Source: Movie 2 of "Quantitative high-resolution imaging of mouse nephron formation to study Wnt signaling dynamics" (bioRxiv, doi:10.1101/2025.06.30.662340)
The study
The authors culture dissected mouse embryonic kidneys (E12.5 or E13.5) on fibronectin-coated chambered coverglass in a low volume of medium, and film Wnt signalling reporters while the ureteric tree branches and nephrons form.

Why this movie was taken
It introduces a knock-in reporter in which mVenus is fused to the C-terminal end of endogenous β-catenin (Ctnnb1), a protein that is both a Wnt effector and a component of cadherin-based cell junctions. Three panels show the same kidney: left, Ctnnb1-Venus in a false-colour scale (apparently dark purple low, yellow high); middle, brightfield (BF); right, the two merged. No treatment is mentioned. According to the methods, confocal stacks were taken every 10 min with a 20x air objective and shown as smoothed maximum projections. The printed clock runs from 00:00 to 12:10, read as hours:minutes. Scale bar 100 µm. The exact embryonic age of this kidney is not stated.

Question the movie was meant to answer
Where in the growing kidney is β-catenin-Venus signal seen, and does its distribution change over time?

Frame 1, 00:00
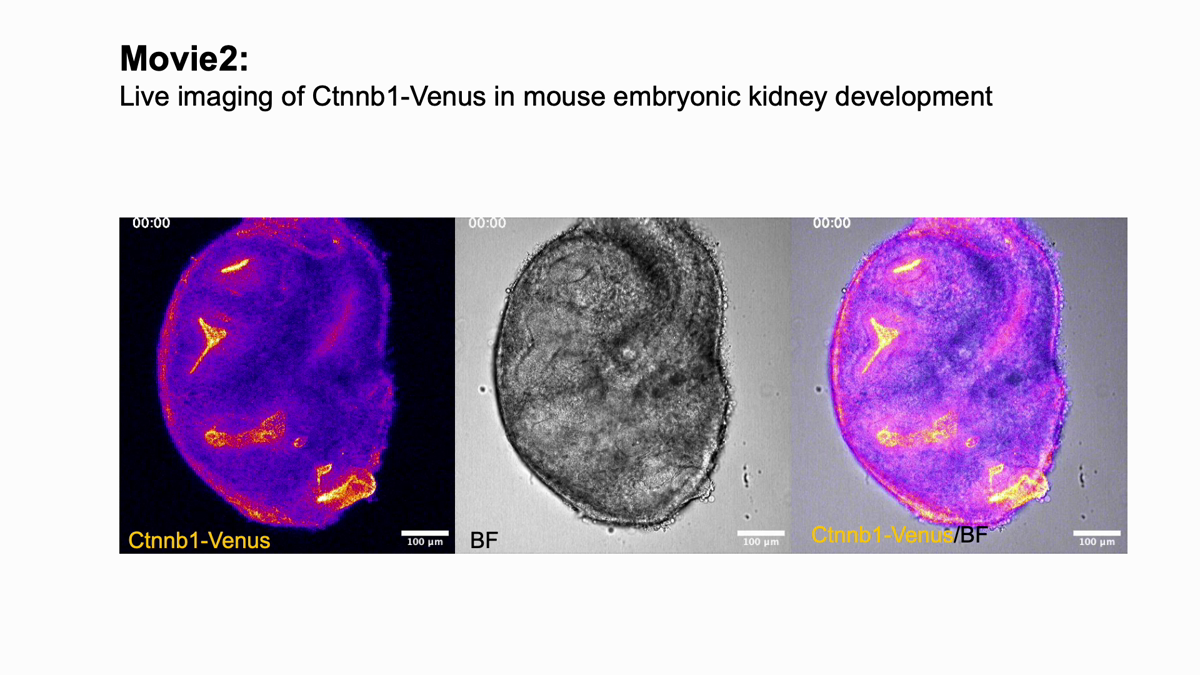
This explant is an embryonic mouse kidney in which ureteric epithelium and metanephric mesenchyme instruct each other. From other work, mesenchymal GDNF drives ureteric tips to branch, while Wnt9b and Wnt4 help nephron progenitors around those tips to aggregate, epithelialise and form nephrons. β-Catenin serves both sides of this process: at the membrane it links cadherins, via α-catenin, to actin, and when Wnt blocks its destruction it enters nuclei and works with TCF/LEF factors. The knock-in reports total β-catenin protein, so a bright signal is not by itself Wnt activity.

At the start, β-catenin-Venus is concentrated in the ureteric tree: a short bar, a three-armed tip, an elongated patch with a fine cellular mesh and a slanting tip at the margin. The thin, intense lines suggest apical junctions packed along narrow lumens, with fainter epithelial walls around them. A companion film of this same explant carries Cherry-Lef1, which marks early nephrons but not ureteric epithelium. There, Lef1 fills pockets beside the tips. β-Catenin is already strong in one, a small hook beside the marginal tip, and moderate in a spot near the elongated patch, but weak in the others. Mesenchyme is low and diffuse, the outer cell layer enriched, and a dim, broad band opposite the tips may be a deeper duct. Nuclear β-catenin cannot be resolved here.

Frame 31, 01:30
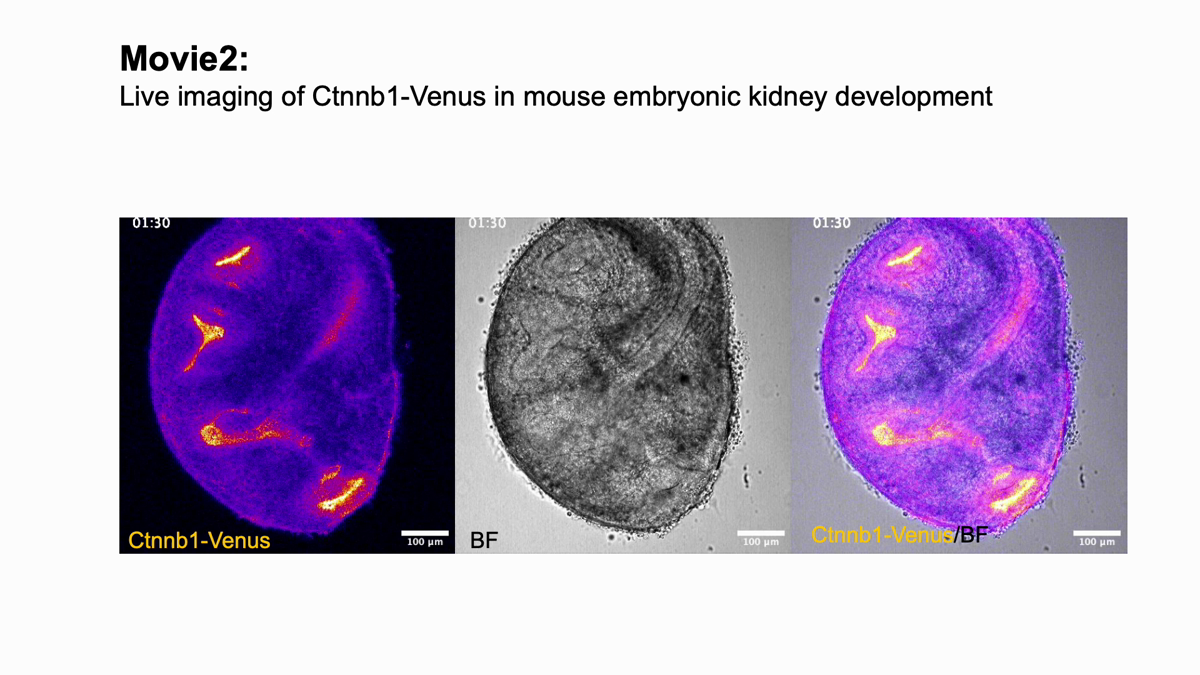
The kidney is probably settling and flattening onto its fibronectin substrate, bringing more of the ureteric tree into view. The explant widens by roughly 6-7%, and the broad band brightens while paired walls sharpen around it in brightfield, strengthening its reading as a duct, probably a ureteric trunk. Because this clarity accompanies a shape change, the brighter signal need not mean that β-catenin is accumulating.

The elongated patch resolves into a rounded ureteric tip on a narrow stalk. The small spot beyond the stalk lies in a Lef1-rich body in the companion film, so it is an early nephron rather than part of the duct. A thin β-catenin-Venus arc also becomes visible curling back from the stalked tip, inside another Lef1-rich pocket: an early nephron in the angle beneath its tip, beginning to show a junctional line. The marginal tip becomes an intense line within a fainter oval wall, as junctions concentrated around a narrow lumen would look. The bar and three-armed tip keep their basic form, so no new branch is evident.

The outer layer loses its enrichment steadily through the whole interval, with about two-thirds of the excess over the tissue beneath gone by 01:30. Its cells may be spreading and remodelling contacts after dissection, or moving out of the imaged depth.

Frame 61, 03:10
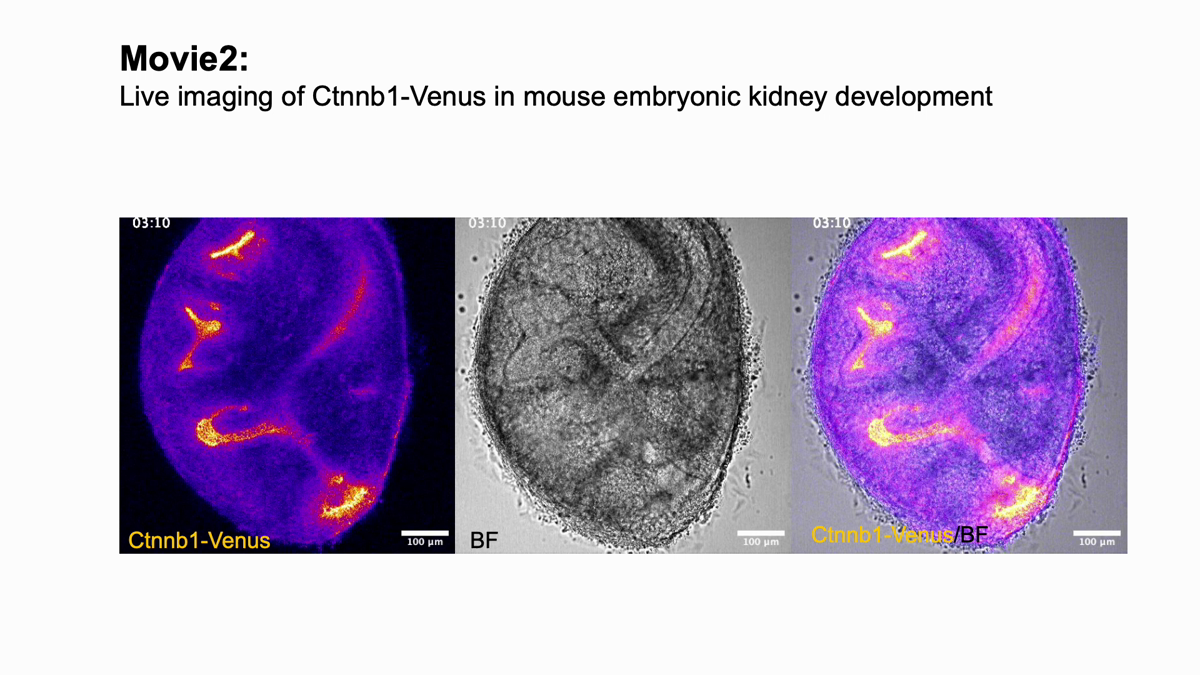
The ureteric tree is now easier to read as one connected network: a faint β-catenin-Venus band links the trunk to the stalked tip's duct, and another continues toward the marginal tip. The explant widens by another 8% or so, so flattening probably brings these connections into view, although real duct growth may contribute.

The tips are also reshaping. The bar gains a short side spur, and one arm of the three-armed tip swells at its end while brightfield shows a lobed epithelial outline around it. Lumens probably widen and fork as tips form ampullae and begin to split, but tilting could look similar. The marginal tip's narrow line broadens into a ragged, cellular patch, consistent with its lumen opening or turning toward the objective.

The early nephrons lag behind. The arc joined to the stalked tip is now clear, but patches inside the Lef1-rich pockets beside the bar and the three-armed tip stay small. The pocket beneath the swollen arm has Lef1 in the companion film while β-catenin in its far half is still at mesenchymal level, so there Lef1 comes first.

By about 02:20 a small streak appears in previously dim tissue near the outer layer and persists; its origin is unresolved. Most mesenchyme stays low.

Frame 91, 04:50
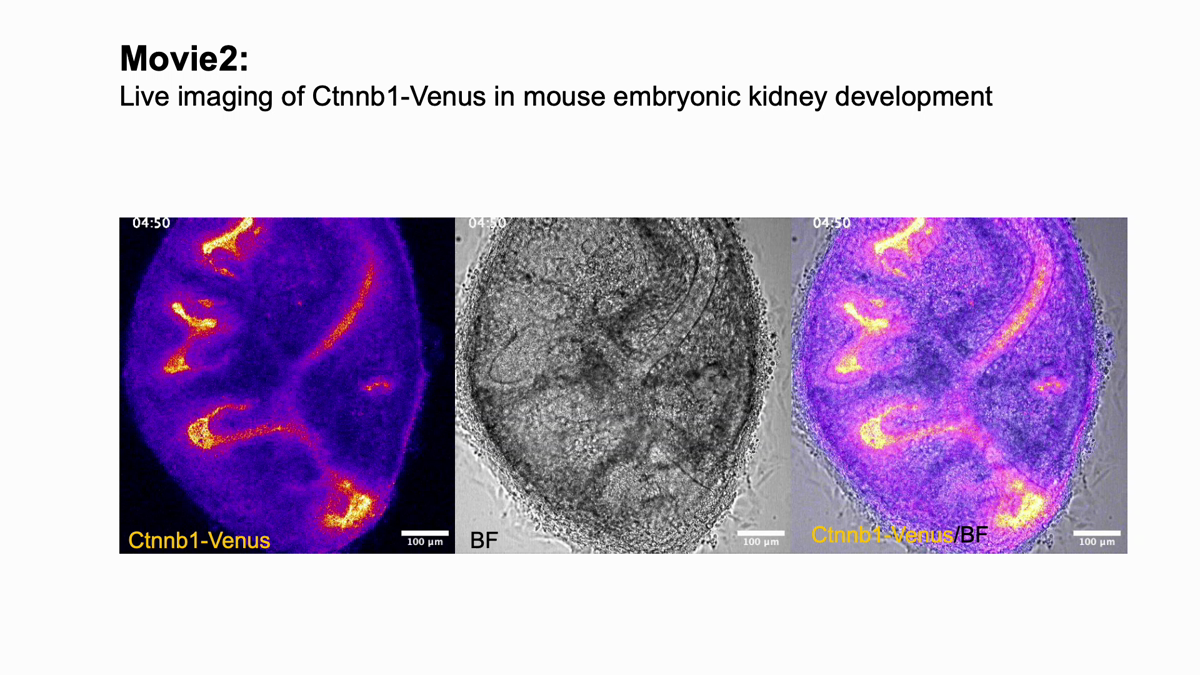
Early nephrons are beginning to build β-catenin junctions beside the ureteric tips. Beneath the swollen arm of the three-armed tip, a faint β-catenin-Venus line appears from about 04:00, brightest next to the tip and fading toward its far end, and it runs through a Lef1-rich body in the companion film. In other work the end of the nephron at the ureteric tip is its distal end and has the highest β-catenin signalling [PMC4337611], so junctional signal starts distally here. The arc beside the stalked tip becomes more distinct, and a curved strand links the Lef1-rich patch beside the bar to the bar's end. These are nephrons rather than ureteric side branches.

The ureteric tips keep remodelling. The bar's spur thickens into a clear side arm, making its lumen three-cornered, as an ampulla starting to split would, although flattening could expose an existing arm. The notch at the margin lies between the ureteric tip and the nephron beside it, so it need not mean that the tip is splitting. The trunk condenses into a sharper central line, probably lumen-side junctions coming into better view.

The explant spreads by about 12%, and spindle-shaped cells crawl out around its edge onto the substrate. The isolated streak brightens, still of uncertain origin. Mesenchyme stays low, with no visible shift to nuclei.

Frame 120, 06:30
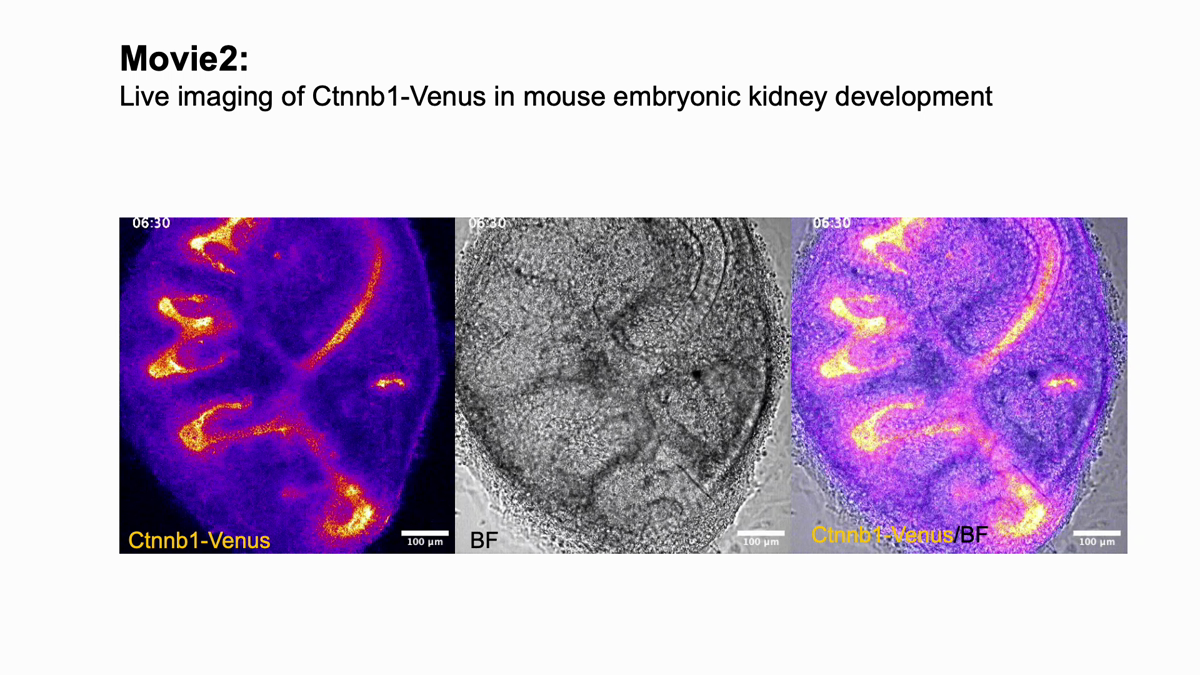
Early nephrons are extending junctional β-catenin along their length. Beneath the three-armed tip, the line that began beside the tip now reaches the far end of the Lef1-rich body, and the arc at the stalked tip thickens and brightens along its whole course. The strand beside the bar becomes continuous with the bar's end, and the patch on the three-armed tip's other side gains a thin link to that tip. Each runs through Lef1-rich tissue in the companion film while the tip itself has almost none, so these paired arms are tip plus nephron, not a splitting tip. In other work the renal vesicle keeps contact with the ureteric bud, but a continuous lumen forms only by the S-shaped stage [PMC13370208]; joined signal here shows continuous junctional epithelium, not an open passage.

The crescent at the margin has the same two parts: a bright Lef1-rich dot, the nephron, curving onto the ureteric tip around a dimmer notch.

The ureteric duct from the central junction to the marginal tip and the trunk both brighten, and a faint band now runs from the junction toward the other tips. Beside the marginal duct a faint streak condenses into a small patch without Lef1, which favours a ureteric branch coming into view. The explant widens by at least 7% and meets both sides of the field. Most mesenchyme stays low.

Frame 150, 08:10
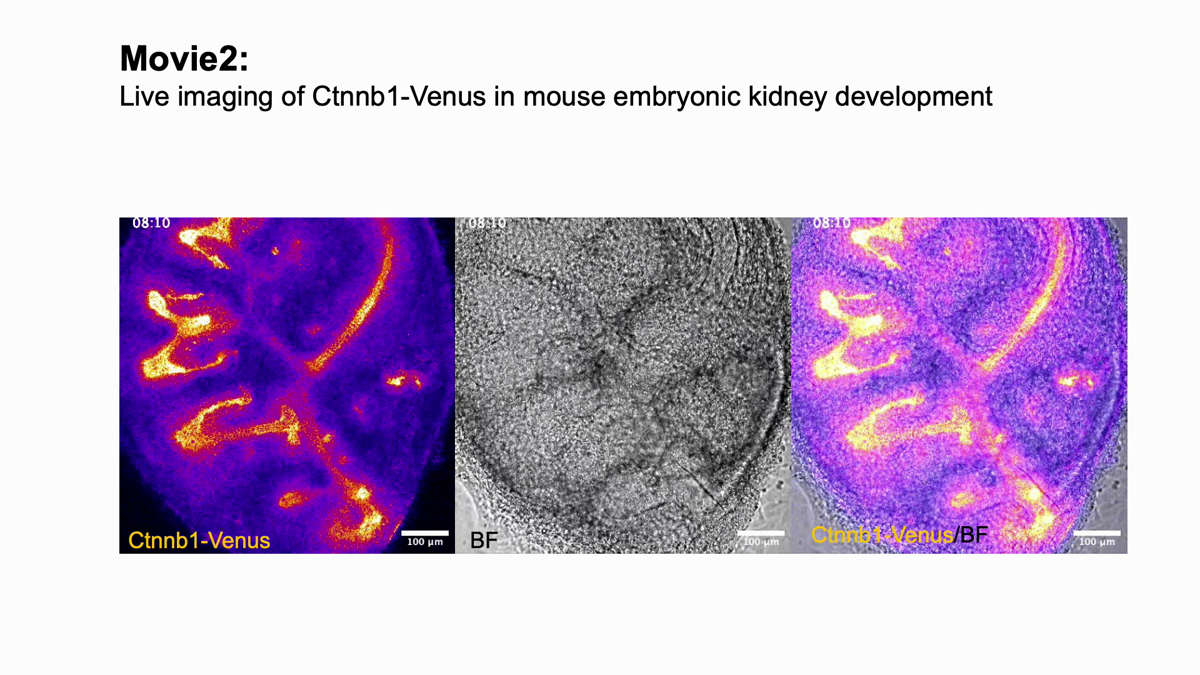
The nephrons beside the tips are lengthening their junctional lines, and several more are appearing deeper in the kidney. In the arc beneath the three-armed tip, β-catenin-Venus now becomes stronger toward the far, proximal part and ends in a small hook, while the arc at the stalked tip is bright throughout. Since the line was first strongest beside the tip, the signal has spread from distal to proximal, as nephron cells polarise around a lumen or join an existing line.

New spots strengthen near the trunk's inner end, below the isolated streak and along the marginal duct. All lie in rounded Lef1-rich bodies in the companion film, so they are early nephrons, though flattening may be revealing rather than creating them. The patch beside the marginal duct brightens and elongates into a comma with a tail toward the duct, but carries no Lef1; it is more likely a ureteric side branch.

Where the stalked tip's duct meets the marginal duct, β-catenin-Venus builds from a wedge into a distinct crossbar, mostly after about 07:20, as if the branch point is opening or tilting. Lef1 is no higher there than around it, which fits ureteric epithelium. The isolated streak becomes an uneven arch. Brightfield walls blur, probably through thinning or focus change. Most mesenchyme remains low.

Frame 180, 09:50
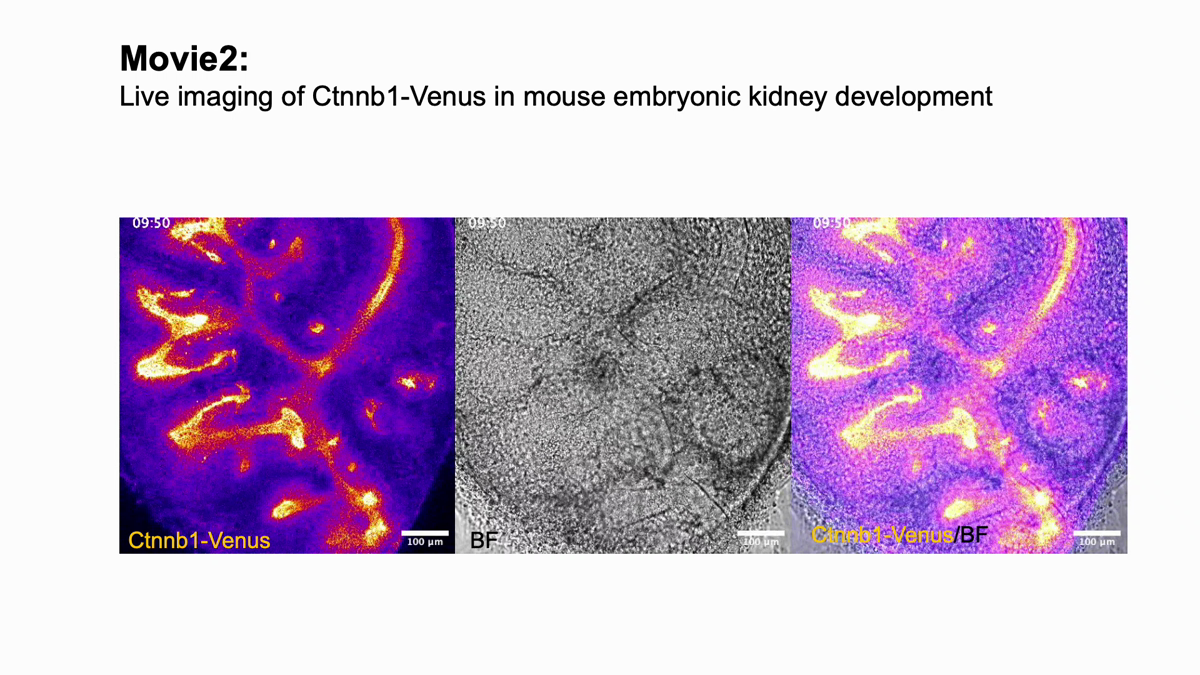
Two kinds of epithelium now separate more clearly: connected ureteric ducts and small isolated nephrons. β-Catenin-Venus strengthens steadily along the duct from the trunk junction toward the bar and three-armed tips, and after about 09:00 a curved band links it to a patch beyond the bar. That patch lacks Lef1 in the companion film and is therefore a ureteric side branch.

By contrast, the spot near the trunk's inner end brightens and rounds into a compact body with no visible link to the duct, the one below the isolated arch lengthens into a short streak, and two smaller spots strengthen beside the new side branch. All four sit in Lef1-rich tissue, as renal vesicles gathering cadherin junctions around a small lumen would. Continued flattening could also be revealing them. In the tip nephrons, the two arcs brighten to nearly the level of the ureteric tips and their far ends curl into hooks, perhaps a bending lumen.

A faint spot beside the stalked tip's duct strengthens without Lef1, so it is probably a small ureteric branch. The crossbar intensifies, mainly at its end farthest from the junction, and the comma brightens but keeps its tail. Most mesenchyme stays low, again favouring junctional enrichment.

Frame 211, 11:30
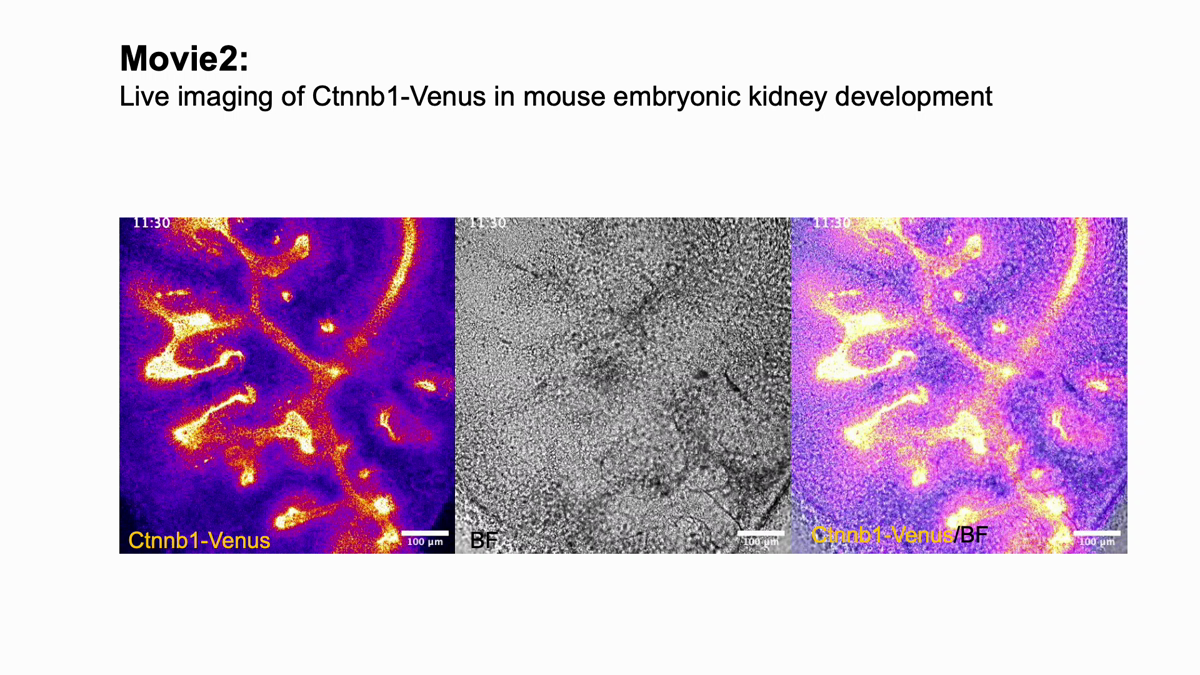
The ureteric tree is resolving into a more continuous network, with two structures that looked separate now joined to it. The comma's faint tail strengthens steadily into a broad β-catenin-Venus band reaching the marginal duct, and the spot beside the stalked tip's duct elongates and, from about 10:40, gains a faint arc toward that duct. Both lack Lef1 enrichment in the companion film, so they are probably ureteric side branches. The link to the side branch beyond the bar also thickens.

The duct from the central junction toward the tips sharpens into a narrow line, probably lumen-side junctions. Over the same interval the trunk's inner end dims, the stalked tip's duct becomes patchier, and the bar and the nephron strand beside it fade into diffuse haze. These opposite changes suggest tissue shifting in depth as the explant spreads, rather than a general rise in β-catenin.

The isolated nephrons mature in place. The body near the trunk briefly shows a dark centre around 10:40, as a small lumen would, and the streak below the isolated arch lengthens into a forked line within its Lef1-rich body. Neither has a visible link to the tree. The isolated arch condenses at its inner end, where a narrow slit becomes visible from about 10:30, while its outer limb fades. Mesenchyme remains low.

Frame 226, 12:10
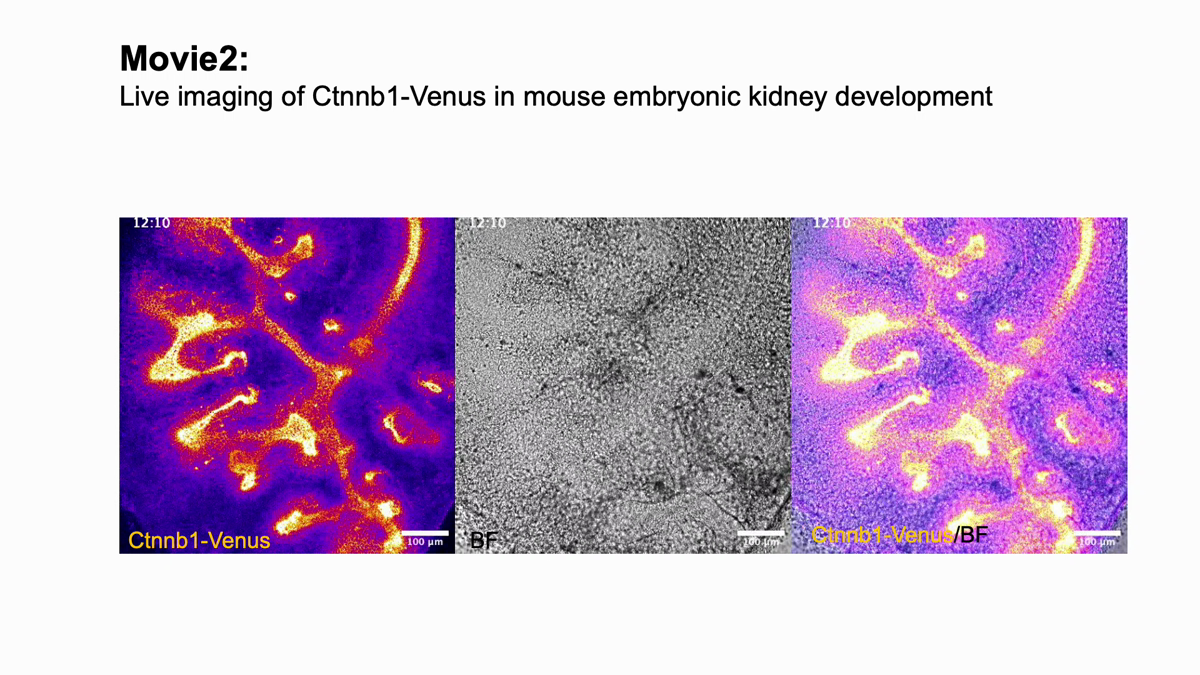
Small epithelia are organising around probable lumens. The inner end of the isolated arch is now a compact oval around a dark slit that was already discernible before 11:30 and is clearest around 11:50, while its outer limb has faded at the edge of the field. Lef1 is only weak there in the companion film, so whether it is nephron or ureteric remains unresolved. A spot cupped by the side branch beyond the bar now looks like a small ring or arc, and this one does sit in Lef1-rich tissue, as a renal vesicle opening a cavity would. A turning or newly exposed tubule remains possible. The forked nephron line below the arch keeps its shape.

The main duct continues to strengthen into a broader β-catenin-Venus band, while the nephron lines beside the bar and on one side of the three-armed tip fade into diffuse haze and the trunk's inner end becomes a rounder patch. These mixed changes again fit tissue tilting or moving in depth as the explant spreads.

Over 12 hours, the signal is high first in ureteric epithelium and then increasingly in Lef1-rich nephrons, where it follows thin lumen-like lines, and stays low in mesenchyme. At this resolution the film shows no clear nuclear shift and cannot measure Wnt activity.

